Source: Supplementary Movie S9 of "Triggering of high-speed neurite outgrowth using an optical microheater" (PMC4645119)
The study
The authors focus a 1,455-nm infrared laser, which is absorbed by water, near cultured rat hippocampal neurons to make a local temperature gradient under the microscope. They test how neurites respond to it and whether calcium, the cytoskeleton and molecular motors play a part.

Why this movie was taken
It belongs to the calcium experiments. A neuron cultured for 1 day is loaded with fluo-4, a fluorescent indicator of intracellular calcium (brighter when calcium rises), shown here in a black-orange-yellow-white colour scale. No drug is mentioned for this cell. Single panel. The starting temperature is 36 °C and the laser power 11 mW, which in these experiments warms the cell by about 5 °C. The clock is in seconds: the laser is turned on at 0 s and off at 60 s, and the film runs from about -10 s to 80 s, about 1 s per frame. A bright spot at the lower left is stated to mark the heat source. Scale bar 10 µm.

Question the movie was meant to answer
Does the intracellular calcium signal of the neuron change before, during or after local heating, and if so when and where?

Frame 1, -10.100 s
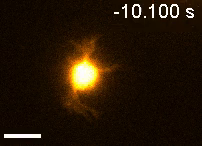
This young hippocampal neuron, one day in culture, is at rest at 36 °C, about ten seconds before the laser comes on. Its rounded soma, roughly 7-8 µm across, has sent out several short neurites. Two of them, on opposite sides, spread into thin, fan-like or branched ends that are probably growth cones, and a finer process leaves from a third side. At this age an axon has often not yet been specified, and nothing here identifies one.

Neurons normally hold cytosolic calcium near 100 nM by pumping it out across the plasma membrane and into the endoplasmic reticulum. Channel opening or store release can therefore raise it sharply, and in growth cones such rises steer actin, microtubules and motors. The experiment asks whether about 5 °C of local warming triggers such a rise, through heat-sensitive channels, store release or altered pumping, or whether neurites could respond without one.

Fluo-4 is much brighter in the soma than in the neurites, but this mostly reflects the soma's thickness and dye content, so it does not show that somatic calcium is higher. The soma is also near the top of the display scale, which could hide a further rise there. One frame gives only a baseline; spontaneous activity cannot yet be judged.

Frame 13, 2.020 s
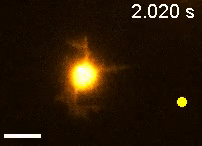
The neuron's peripheral processes are already remodelling before any heat arrives, without an obvious calcium surge. Between about -8 and -4 s the fine process lengthens by roughly 2 µm, then holds. Meanwhile one broad growth cone narrows to a thin shaft with a side branch, and the opposite fan rearranges. Such speed suits actin-based filopodia and lamellipodia better than microtubule-driven neurite growth, though a focus shift could add to the apparent change. Because this precedes the laser, extension toward the eventual heat source cannot be a thermal response. That source, marked on the fine process's side rather than at lower left, is about 27 µm from the soma.

Two seconds into heating, calcium has not visibly risen. Instead the soma's fluo-4 signal, steady before the laser, drops by roughly 5% in the first heated frame. So abrupt a step is not bleaching. It fits immediate warming of the dye, whose fluorescence is weaker when warm although its calcium affinity increases (PMC9371657). It could mask a small early calcium rise.

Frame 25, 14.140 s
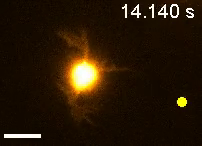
The soma's fluo-4 signal now starts to rise, so cytosolic calcium probably begins to climb there during heating. The initial dimming lifts from about 5-6 s, the signal regains its pre-heating level near 9-10 s, and by 14 s it is only about 10% above it, the saturated core being modestly larger. This gradual climb lags the near-immediate warming, so it does not look like a direct temperature effect on the dye, and bleaching cannot explain it. Slow store release, or influx outpacing pumping, would fit, but neither is tested here. Slow refocusing could contribute to so small a change.

No comparable brightening or travelling calcium wave is visible in the neurites. Even so, the growth cone on one side spreads steadily, its edge advancing about 4 µm away from the heat source, while the opposite fan extends about 1-2 µm with a thin, filopodium-like tip. The fine process on the heated side gains no lasting length. Actin-driven protrusion probably continues, but given the earlier motion, heat need not be its cause.

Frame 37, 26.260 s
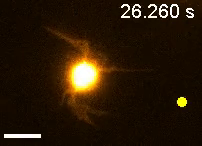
The neuron now lengthens its fine process markedly on the heated side, with no matching calcium surge along it. The process first bends and draws back slightly, then reaches about 5-6 µm farther out, gaining most of this after 20 s and fastest between 22 and 24 s. Its tip is now roughly 11 µm from the heat source, though not aimed straight at it.

Near 2 µm/s, that burst exceeds usual filopodial actin growth, so straightening or swinging of a flexible process into focus probably adds to real protrusion. Motor-driven microtubule sliding is another possibility, untested here.

The opposite side also changes: the growth cone facing away from the heat narrows into a tapered shaft and extends about 3-4 µm, so outgrowth is not confined to the warm side. It narrows without an overall gain in signal, as expected if its cytoplasm simply gathers into a thinner shaft. The third fan condenses into branches and brightens modestly after 20 s.

Somatic fluo-4 keeps climbing slowly, to nearly 20% above its pre-heating level, consistent with calcium still rising. The delayed extension follows the start of that rise, but order alone does not show cause.

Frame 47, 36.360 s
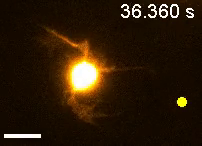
A much steeper fluo-4 rise now sweeps the neuron, and it begins in the neurite facing away from the heat. From about 29 s that neurite's total signal climbs by some 70-80% within seven seconds, brightening along its whole length together rather than as a front moving along it. Its shaft had already narrowed to about 1 µm and keeps that width, so gathering cytoplasm cannot account for the gain; a cytosolic calcium rise is the likeliest reading.

The soma follows: its slow climb steepens from about 33 s, and the glow around its saturated core gains nearly 20% by 36 s. The third fan also brightens, and the fine process on the heated side brightens weakly and last, at about 35 s. These staggered onsets argue against one focus shift of the whole cell, though each thin process could still move into focus. The part farthest from the source leading the response does not fit calcium entry graded simply with local warmth. Influx or store release within that neurite, then recruitment of the soma, would fit, but neither is tested.

The heated-side process had already extended before this rise; its outer part now swings, fades and ends no longer than it began. Facing away, the bright strand gains little length, and a faint veil, possibly a thin lamella, appears beside it. The third fan compacts while one thin branch extends about 2-3 µm.

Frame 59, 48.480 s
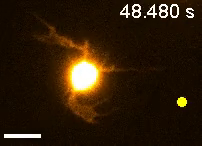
The cell-wide fluo-4 rise reaches its peak and then eases only slightly, while the growth cones spread open again. Somatic signal keeps climbing until about 40-42 s, when the glow around the saturated core stands some 60% above its pre-heating level, then slips by about 5%. The neurite facing away peaks earlier, near 37 s, and loses roughly a sixth of its peak signal by 42 s; the third fan peaks with the soma, at nearly twice its starting level. Calcium removal therefore seems to catch up with entry or release without restoring the baseline.

Facing away from the heat, the narrow strand broadens and forks after about 42 s. One thin branch advances roughly 4-5 µm, and the faint veil beside it becomes a second arm, which supports a lamella. The strand is dimmer per area as it widens, but the neurite's total signal stays well above its level before 29 s. Reopening of the growth cone just after the calcium peak could reflect calcium acting on actin, though the order alone does not show it. The third fan fills into a broader sheet, as actin-driven lamellipodial spreading would produce, while its thin branch shortens and curves late on.

On the heated side, the fine process shortens or fades until 40 s, then reaches out again, bending, to about 10 µm from the source. Its roughly 6 µm reappearance within 2 s is too fast for ordinary actin growth and favours swinging or refocusing.

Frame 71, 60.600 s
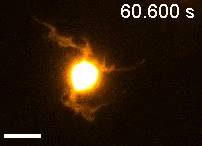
The neuron holds its raised calcium signal almost to the end of heating, while its neurites mostly draw in. The soma and both larger neurites sag by only a few per cent from 48 to 59 s, so removal is slow or still opposed by entry or release. In the first frame after the laser goes off, the soma's unsaturated glow and all the neurites brighten together by roughly 10%. This mirrors the dimming when heating began, so it most likely reports the cooled dye fluorescing more strongly rather than new calcium entry. Half a second is too brief to judge recovery.

Facing away from the heat, the neurite progressively loses its second arm, which shortens by about 4 µm into the shaft, while the thin leading branch pulls back 1-2 µm. The third fan thins, and its fine side branches sweep outward before one shortens or leaves focus. Actin disassembly and myosin-driven retrograde flow could cause such withdrawal, but neither is tested here.

On the heated side, the fine process fades back to about 56 s. It then reappears up to 5 µm short of its earlier reach, its tip curling away from the heat source. Part of its clearer appearance after switch-off comes from that brighter dye. No fresh calcium surge accompanies these movements.

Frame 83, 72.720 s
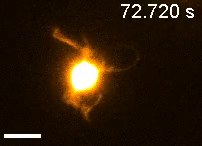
The neuron shows no calcium recovery in the 12 s after heating stops, while its projections pull in and curl. After the quick brightening at switch-off, the glow around the soma stays about 60% above its pre-heating level and even creeps up slightly. The two larger neurites remain at nearly twice their starting signal, so the persistence is not merely hidden by the saturated core. Stronger dye fluorescence on cooling accounts for a step of about 10%, too small to explain the rest. Lasting influx or slow removal would, but neither is tested.

Facing away from the heat source, the neurite loses about 5 µm of thin tip between 62.6 and 64.6 s. Its remaining shaft then holds its length, narrowing into a brighter, blunt-ended strand. Filopodial withdrawal and actomyosin contraction could explain this, although the abrupt tip loss may include lifting out of focus. The third fan compacts as one side branch flicks out briefly, then swings toward the soma.

On the heated side, the fine process progressively loops back toward the soma. Its steady curling after cooling favours real bending over a switch-off focus shift alone. No neurite shows a new calcium wave.

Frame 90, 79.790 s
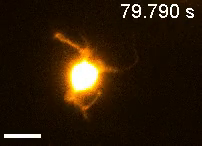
The neuron still shows no calcium recovery 20 s after heating stopped. The glow around the saturated soma remains about 60% above its pre-heating level, and the two larger neurites are down only slightly over these last seconds. Calcium therefore probably stays raised, through continued influx or slow removal, well after the temperature has returned. Slow changes in focus could still contribute to the exact level.

The neurites continue small withdrawals. Facing away from the heat source, the shaft loses its hooked end and draws in about 1 µm, leaving a slender strand with a slightly rounded tip, as when a growth cone collapses or pauses. The third fan stays compact, its side branch still bent toward the soma.

On the heated side, the returning arm of the loop fades by about 76 s and the rest remains a dim arc. The arm probably retracted or left focus, so curling did not simply continue. No new calcium wave appears. These late withdrawals happen under a sustained high signal, which could favour retraction, but no separate calcium event times them.

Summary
This one-day-old hippocampal neuron carries motile neurites whose growth cones are probably reshaped by actin and motors, while pumps and stores normally keep cytosolic calcium low. The neurites were already remodelling before the laser came on. Fluo-4 dimmed by about 5% in the first heated frame, as warmed dye would. Somatic signal then climbed slowly from about 6 s to nearly 20% above baseline. A steeper rise followed: first in the neurite facing away from the heat at about 29 s, then in the soma from about 33 s, and weakly in the heated-side process at about 35 s. The third fan brightened over the same period. Somatic signal peaked near 40-42 s, about 60% above baseline, and sagged slightly. Everything brightened by roughly 10% at switch-off, probably from cooling of the dye, and stayed high to 79.8 s.

The neurites kept changing shape throughout. The process on the heated side reached farther at 20-26 s, before the steep rise, then swung, faded and finally curled back. The neurite facing away narrowed to a strand by 26 s, brightened, forked after about 42 s and reached roughly 20 µm from the soma's centre. It began to draw in before 60 s and ended near 13-14 µm. The third fan alternately spread and compacted.

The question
The movie largely answers yes. Before heating, fluo-4 shows no surge. During heating it dims briefly (1-5 s), rises slowly in the soma (6-30 s), then rises steeply in neurites and soma (29-42 s). The neurite facing away roughly doubles its early signal and the somatic glow gains about 60%. Within that neurite the rise is simultaneous along its length at one-second resolution, but between parts of the cell the onsets are staggered over about six seconds. After heating there is no recovery within 20 s (72.7 and 79.8 s).

Calcium very probably rose. Display saturation hides the peak inside the soma, but the unsaturated neurites and the glow around the soma show the same change, while the empty background does not follow it. Warming also raises fluo-4's calcium affinity while dimming it (PMC9371657); those effects should be immediate and reverse on cooling, unlike the late, lasting rise. One cell without an unheated control or a calcium-insensitive dye cannot show that heat caused it, and focus may contribute.

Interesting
First, the steep rise begins in the neurite farthest from the heat source, about half a minute into heating. Calcium entry or release may have crossed a threshold in that neurite and then recruited the soma, or it may be a spontaneous event coinciding with heating. In cortical neurons, laser warming near growth cones acts through TRPV1 channels and calcium influx (PMC4962095). I am fairly confident of the order in the larger compartments, not of its cause. Unsaturated ratiometric imaging, unheated controls, calcium-free medium, channel blockers and store depletion would separate these.

Second, the signal outlasts heating by 20 s, beyond the small step expected from cooling the dye. Lasting influx or slowed removal could hold calcium high. My confidence that calcium stayed raised is moderate. Longer recording, with pump or channel inhibitors, would test it.

Third, neurites moved before the steep calcium rise as well as after it, and the one facing away made one of the largest excursions. Warming across the cell may speed actin turnover or motors without setting direction, with calcium adding later effects such as forking or withdrawal; or this may be spontaneous exploration. I am confident of the order, not of the cause. Many cells, with the source on different sides, mock irradiation and calcium buffering, would test it, with actin and tubulin reporters.

